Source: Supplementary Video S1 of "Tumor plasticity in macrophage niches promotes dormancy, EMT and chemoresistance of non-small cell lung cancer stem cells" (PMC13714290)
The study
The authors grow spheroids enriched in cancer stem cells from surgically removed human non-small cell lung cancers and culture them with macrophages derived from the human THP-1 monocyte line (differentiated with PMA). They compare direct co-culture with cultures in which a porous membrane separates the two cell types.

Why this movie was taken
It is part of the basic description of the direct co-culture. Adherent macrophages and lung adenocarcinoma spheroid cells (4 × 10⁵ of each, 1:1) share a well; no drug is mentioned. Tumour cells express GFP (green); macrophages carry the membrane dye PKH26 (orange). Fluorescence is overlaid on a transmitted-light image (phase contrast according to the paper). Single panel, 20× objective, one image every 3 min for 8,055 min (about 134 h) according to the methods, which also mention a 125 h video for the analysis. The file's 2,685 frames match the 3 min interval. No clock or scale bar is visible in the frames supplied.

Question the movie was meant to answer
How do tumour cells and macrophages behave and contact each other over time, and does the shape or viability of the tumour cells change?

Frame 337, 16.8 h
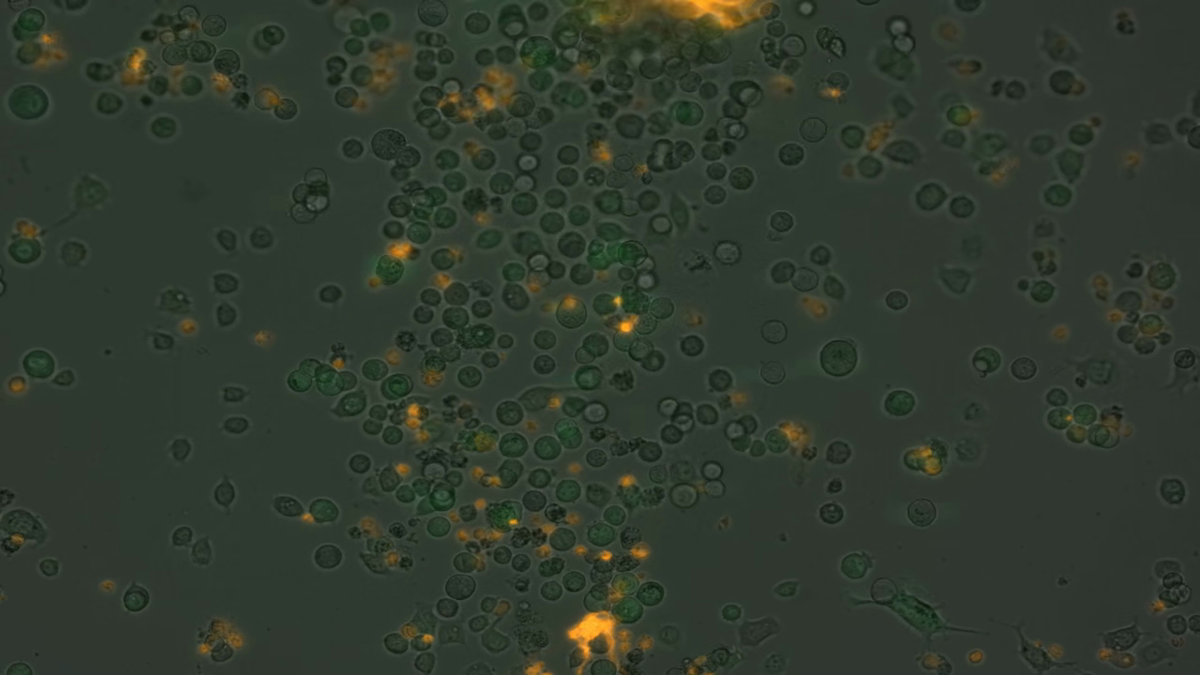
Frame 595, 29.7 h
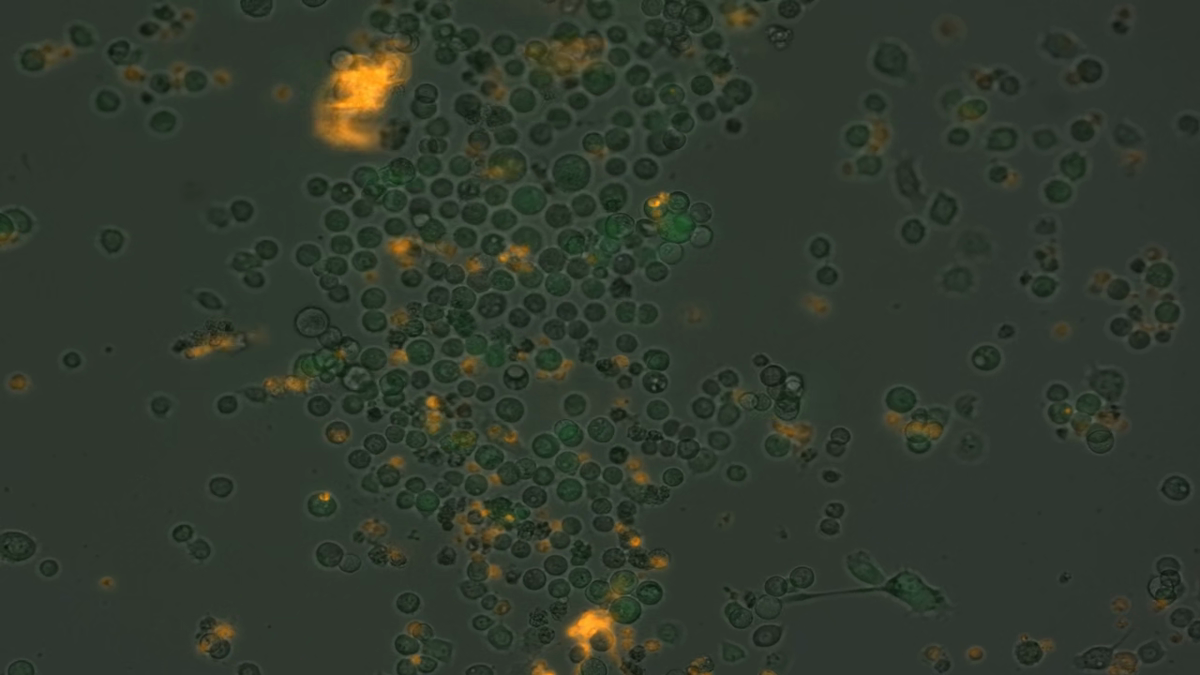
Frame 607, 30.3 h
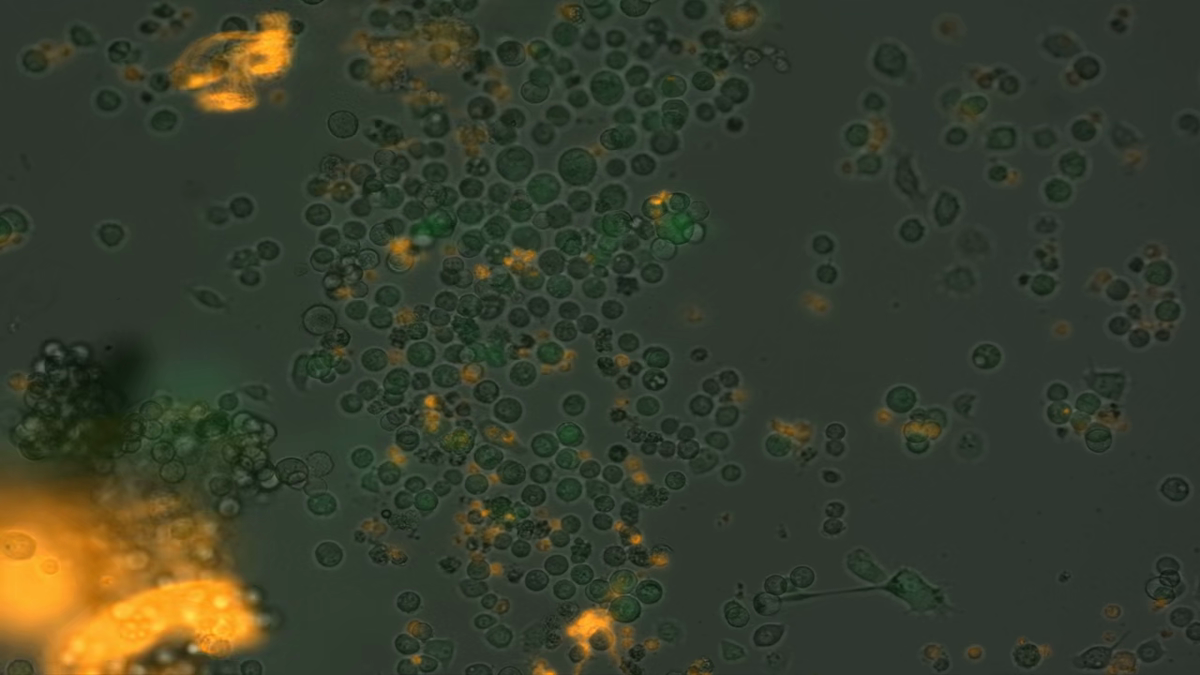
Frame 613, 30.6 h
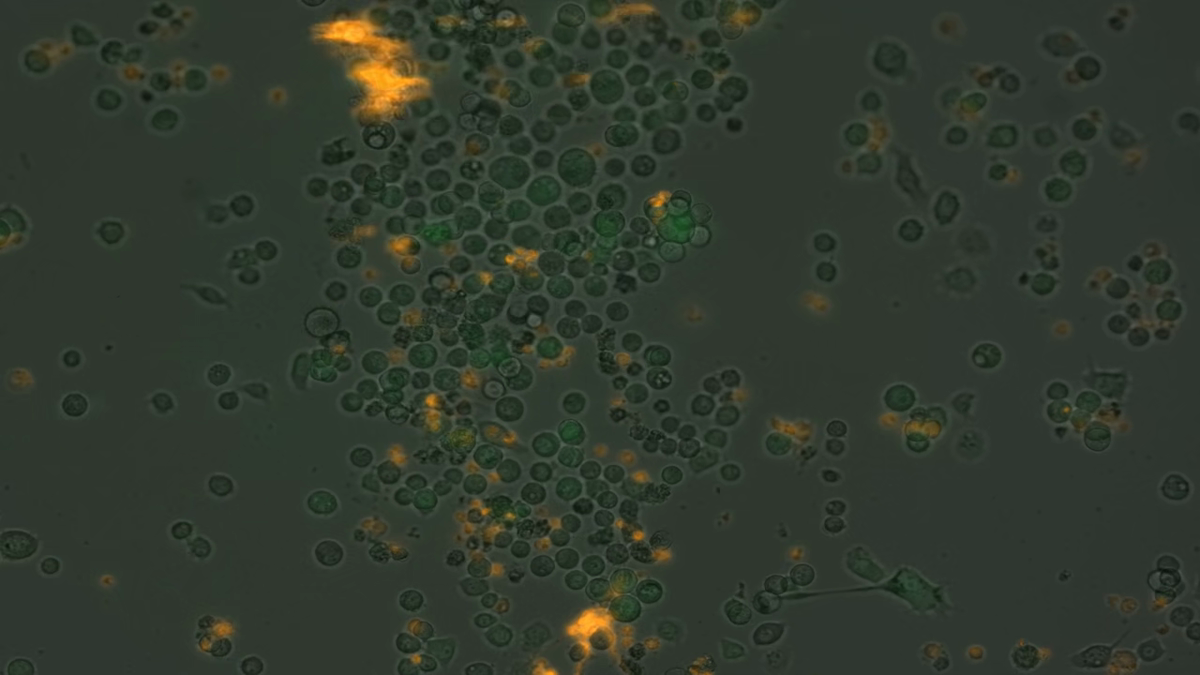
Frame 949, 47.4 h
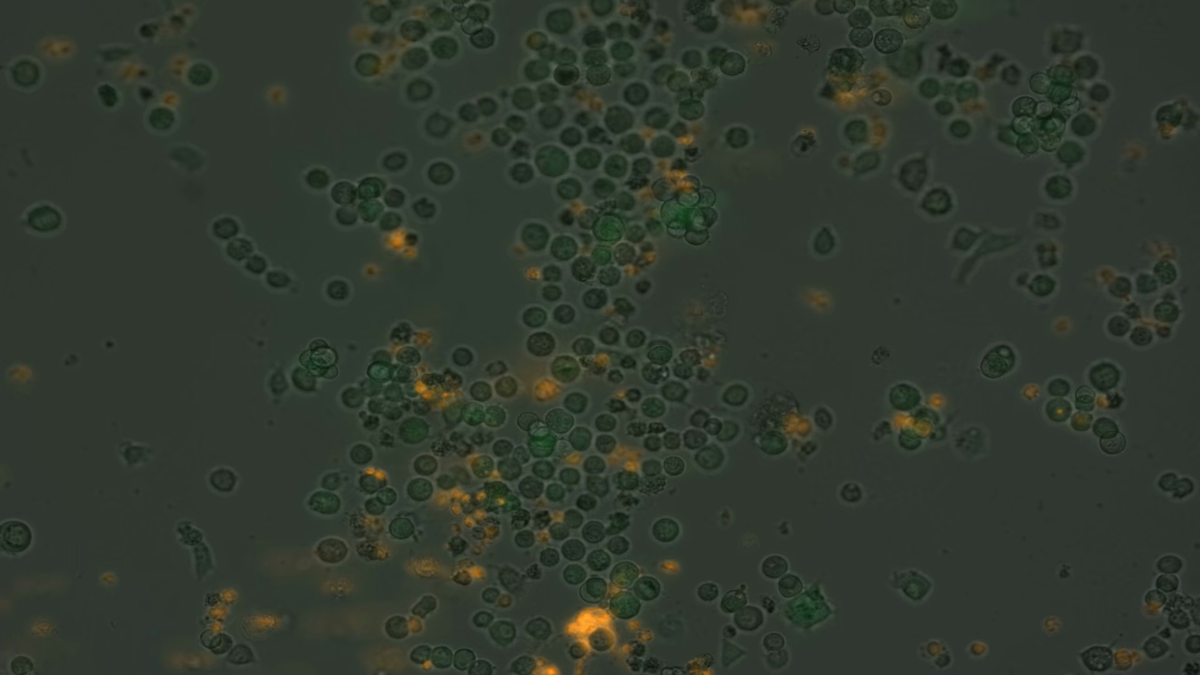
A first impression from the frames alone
PKH26 bodies appear to travel around the edge of round tumour cells, clockwise in both cases. On the first cell, the PKH26 spot lies at the lower edge at 11.5 h, at the left side at 19 to 23 h and near the top by 26.8 to 29.7 h. On the neighbouring cell, the paired spots first turn within the round outline (72.7 to 84.3 h). They then lie at its left edge at about 92 h, at the top at 99.7 h and on the right from 106 to 118 h. Each covers roughly half a turn in 14 to 18 h, in the same direction, while the tumour cell stays intact and in place. A macrophage or dye-bearing fragment could be crawling over the surface. The round cell could instead be rotating in place, or flow could be turning it. A contact that moves for a day or two without engulfment or death differs from both phagocytosis and fixed adhesion. Two cases sampled about every 4 h cannot establish handedness.

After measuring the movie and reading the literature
Dye bodies slowly circle two round cells
On two round cells in a macrophage–lung-cancer co-culture, a small stuck body carrying macrophage dye moves slowly round the cell over a day; one cell seems to turn with its body, the other mostly does not, and no shared direction is found.

The first reader saw macrophage-dye spots move round two round cells. The movement is real in both (2 of 2), but not as described. On the first cell the spot rests at the upper right for nine hours, then sweeps down, along the bottom, up the left and over the top, about 305°. It is lost between frames 596 and 601 as a floating clump enters; the green cell remains. On the second cell the doublet first turns about 60° counter-clockwise, returns, spends about 13 h over the middle of the cell, and then moves about 190° clockwise (86-108 h). That host drifts and is only weakly green.

No shared handedness is found. Among 313 long-tracked round cells, mean rotation is indistinguishable from zero, with 54 beyond 3°/h each way. Circling is also uncommon: of 25 dye tracks beside a round cell, 20 changed angle by less than 70°, and three of the other five were not clean circling.

Does the cell carry the body, or does the body move over the cell? An earlier test with the static pattern removed suggested that both cells turn. It failed a negative control, inventing rotation in a host that did not turn, and I withdraw it. The plain test passes: a static host with the dye pasted on gives near zero, and a turned host is recovered. By this test the second cell's interior turns at about 13°/h beside a body at 10.6°/h (94-108 h), so the cell probably carries it. Window by window agreement is weak, however. The first cell's interior turns at only 4-9°/h while its body moves at 24°/h, and at about 3°/h against 14°/h later. There the body mostly moves relative to the interior. One interior point did shift clockwise for some hours, and cortex turning or tilted rotation could escape the test.

What moves the body in the first cell is untested. A sliding neighbour touches the cell as the fast phase starts, but motion continues after it leaves. The bright body is about a third of the cell's diameter with no larger outline, so I infer a fragment or dye clump; a crawling small macrophage is possible but unproven.

The paper counts contact durations from this movie; I found no mention of circling in its text. Fig. 3 could not be opened. The nearest opened mechanical comparison finds beads stationary on detached amoebae. What is left is two descriptive cases, and a caution that a day-long contact may be with a small dye body.

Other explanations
1. Both bodies carried passively by turning cells: about 20%. For: cell 2 fits; other round cells show rotation of either sign. Against: cell 1's interior turns at about a fifth to two fifths of the body's rate.

2. A living small macrophage or motile fragment crawling over the host: about 12%. For: cell 1's body moves relative to the interior. Against: no protrusions or larger outline seen; no viability or lineage marker.

3. Push by a neighbour or by flow as sole cause: about 13%. For: cell 1's fast phase starts while a neighbour touches it and slides past (9-12 h). Against: motion goes on for hours after the neighbour leaves, and the field has no common direction. Flow was not measured.

4. Tracking error, swapped spots or stage drift: below 5%. Steps are small; the fixed landmark moves about 15 px in 30 h and angles are taken about each cell's own centre.

5. Shared clockwise handedness: not supported (54 against 54 of 313; cell 2 reverses by about 60°).

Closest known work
PMC12849310 (opened), nearest mechanical comparison: 0.5 µm beads on detached Dictyostelium cells show no net displacement despite cortical actin flow. Same: particles on the surface of non-adherent cells. Differs: amoeba, small beads, short times; it argues mildly against simple cortical transport.

PMC7480589 (opened): live mouse lymphocytes decorated with phosphatidylserine-positive vesicles, with PKH26-labelled vesicles as a reference. Same: membrane material on live cells. Differs: fixed time points by imaging flow cytometry, 50-100 nm particles, no motion.

PMC13714290 (source, opened): same movie, contact durations only.

PMC12087298 (search abstract only): PKH26 forms non-specific particles; bears on the body's identity.

PMC9729015 (search abstract only): clockwise chirality of endothelial cells on micropatterns; no such bias found here.

Left as new: two descriptive tracks of a dye body moving round a cell for about a day. Nine searches found no direct precedent, but the search covers only open titles and abstracts.

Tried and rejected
- Static-pattern-subtracted texture rotation: withdrawn; in a check a static host gave false rates (25.7 and 16.5°/h in the first window). The subtracted half of a check is set aside for the same reason; only the unsubtracted 313-cell result is used.
- Single-punctum tracking in cell 1: lanes are partly fixed and the brightest point changes identity.
- First population run gave impossible rates from subpixel peaks; corrected in a check.
- First orbit survey returned none, even for cell 1, because of a too strict ring threshold; corrected in a check.
- Other large-angle tracks: 61 is a body on a neighbouring green cell pivoting round another cell (net counter-clockwise); 4 is a spot in or on a cell that becomes lobed and blebbing; 46 is an 80 h shift on an irregular cell.
- Shared clockwise handedness.

